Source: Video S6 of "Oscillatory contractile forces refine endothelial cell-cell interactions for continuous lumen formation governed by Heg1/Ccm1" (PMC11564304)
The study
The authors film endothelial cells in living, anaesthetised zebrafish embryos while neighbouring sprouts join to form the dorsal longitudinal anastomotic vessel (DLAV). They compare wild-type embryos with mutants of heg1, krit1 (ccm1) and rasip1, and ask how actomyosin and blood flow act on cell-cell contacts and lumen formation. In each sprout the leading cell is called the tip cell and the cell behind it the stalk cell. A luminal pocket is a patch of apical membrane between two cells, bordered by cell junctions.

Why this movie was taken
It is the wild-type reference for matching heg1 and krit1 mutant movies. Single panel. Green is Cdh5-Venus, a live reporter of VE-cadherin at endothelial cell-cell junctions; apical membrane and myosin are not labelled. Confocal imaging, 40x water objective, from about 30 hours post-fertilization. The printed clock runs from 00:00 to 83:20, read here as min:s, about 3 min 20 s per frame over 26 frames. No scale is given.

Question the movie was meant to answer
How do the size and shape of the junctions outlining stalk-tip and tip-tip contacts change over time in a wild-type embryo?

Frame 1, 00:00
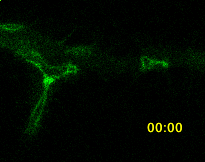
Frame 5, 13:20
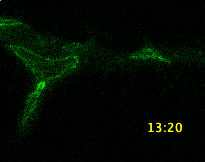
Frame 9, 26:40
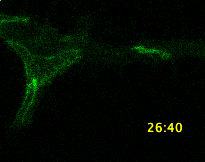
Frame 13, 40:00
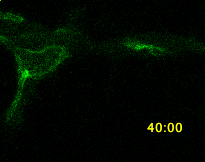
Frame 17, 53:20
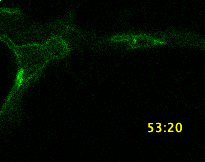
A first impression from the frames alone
Which end of the tip-tip ring grows depends on the reference chosen. Seen: in the raw field, the ring's far end stays near one place while its sprout-facing end moves about a fifth of the field width toward the sprout. The notes read this as one-sided growth toward the sprout. However, the VE-cadherin-rich node drifts about as far in the same direction, so relative to the node the sprout-facing end barely moves and the far end advances away from the sprout. Relative to the third ring, which drifts little, the original reading holds. Inference: the asymmetry called 'fairly certain' in the summary is unsafe. The ring may be growing at its far end, at both ends, or being stretched as the sprouts separate. This changes which tip cell is thought to do the work.

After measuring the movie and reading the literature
Image drift hides which junction end grows
The contact ring between two joining vessel sprouts looks as if it grows only toward one sprout, but the field jumps that way partway through filming, so this one movie cannot say how the growth is shared between the two ends.

When two sprouts meet, their tip cells share a VE-cadherin ring that lengthens so that luminal pockets can join. If one end advances, one might credit one tip cell. The question is whether that inference survives a change of reference.

The decisive test cannot be run. It needs fixed landmarks on both sides, and I found none: a speck search of the ventral background returned only clock residue.

What is seen, in one ring: the sprout-facing end moves 31 px left and the far end 3 px by frames 20-22, while the ring roughly doubles in length. The bright node moves 33 px left, so against it all growth appears at the far end. That half of the observation holds. The other half does not: the third ring ends 14 px further left, is cut by the field edge, and against it growth is 17 px near and 11 px far. The node is no better, since it stays at one height while the ring rises 31 px.

Between frames 10 and 14, four of four regions shift left by 14-16 px, with a method that recovered an imposed shift. Removing that jump alone leaves about 17 px near and 11 px far. Afterwards the ends separate even in raw coordinates, 16 px left and 8 px right, although part of the 8 px recovers ground lost in the jump. Against all five references the far end advances, but by a share of 40-82% excluding the node.

Evidence against me is substantial. Outside the jump, ring and left sprout do not move together (r=-0.06, nine steps), so continuous drift is not shown. The far end correlates weakly with the stalk-tip end (r=0.37). In the other wild-type movie, S1, the far end retreats relative to both sprouts and a speck; in krit1 it merely keeps pace with a speck while the ring shortens. Growth at both ends is therefore 1 of 2 wild-type rings, and I hold it at about 55%. Stretching is not excluded early on, because the right sprout only enters at frames 23-26; the cause of the jump and each cell's contribution are untested.

The paper does not report which end grows; Fig. 4C prints the same apparently uncorrected field and Figs 1, 5 and 6 give areas, interface lengths or shapes. Earlier work in this vessel describes tip-cell convergence and protrusions at ring poles with either cell in front, so growth at both ends would be ordinary. What remains is a caution about reading direction from this movie.

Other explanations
1. Growth mainly toward the left sprout: about 22%. For: raw field; no shared drift outside the jump; in wild-type S1 the ring moves left relative to three landmarks. Against: the four-region jump and far-end advance against 5 of 5 references.
2. Growth only at the far end (node reference): about 8%. For: node-relative numbers. Against: the node slips relative to the vessel; 4 of 5 references leave 5-17 px of near-end growth.
3. Passive stretching as sprouts separate: about 10%. For: a junction reporter alone cannot exclude it; the right sprout is out of view until frame 23. Against: the gap between the stalk-tip ring end and the tip-tip ring shrinks from about 63 to 45 px, though that end also moves; late entry of the right sprout suggests it is not moving away.
4. Focus, projection or threshold artefact setting the ends: about 5%. Threshold moves ends by a few px before frame 22, too little to make about 28 px of lengthening.

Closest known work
PMC6119192 (opened, passages): nearest. In the same vessel, two tip cells converge, their shared ring elongates, and protrusions form at ring poles with either cell's actin in front (24 of 28 events). Same: growth at ring poles with either tip cell. Differs: in passages read, the two ends of one ring are not measured against tissue landmarks. PMC8380458 (opened, passages): anastomotic ring elongation with the same reporter, wild type and rasip1; no end-by-end comparison found. PMC11355451 (not opened, abstract): general drift correction. Left as new: only the caution that this movie's raw field is unsafe for assigning direction.

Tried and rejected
Fixed background specks in the ventral background of the main movie: none persistent apart from clock residue. Third ring as reference: clipped and self-moving. Node as reference: slips and leaves the field. Continuous common drift: not supported outside frames 10-14 (r=-0.06). Step correlation of ring ends with stalk-tip end: 0.37 far, 0.07 near. Right band block matching over the whole movie: unreliable in x. Shoulder after frame 23: detector locks on the ring. S1 automatic ring ends at frames 41-57: broken into pieces by a bright bead, so only frames 14-34 and the lower-threshold fit at frame 67 are used. krit1 lower speck is faint before frame 37 and not used. heg1: ring end abuts another junction. Searches found nothing closer.

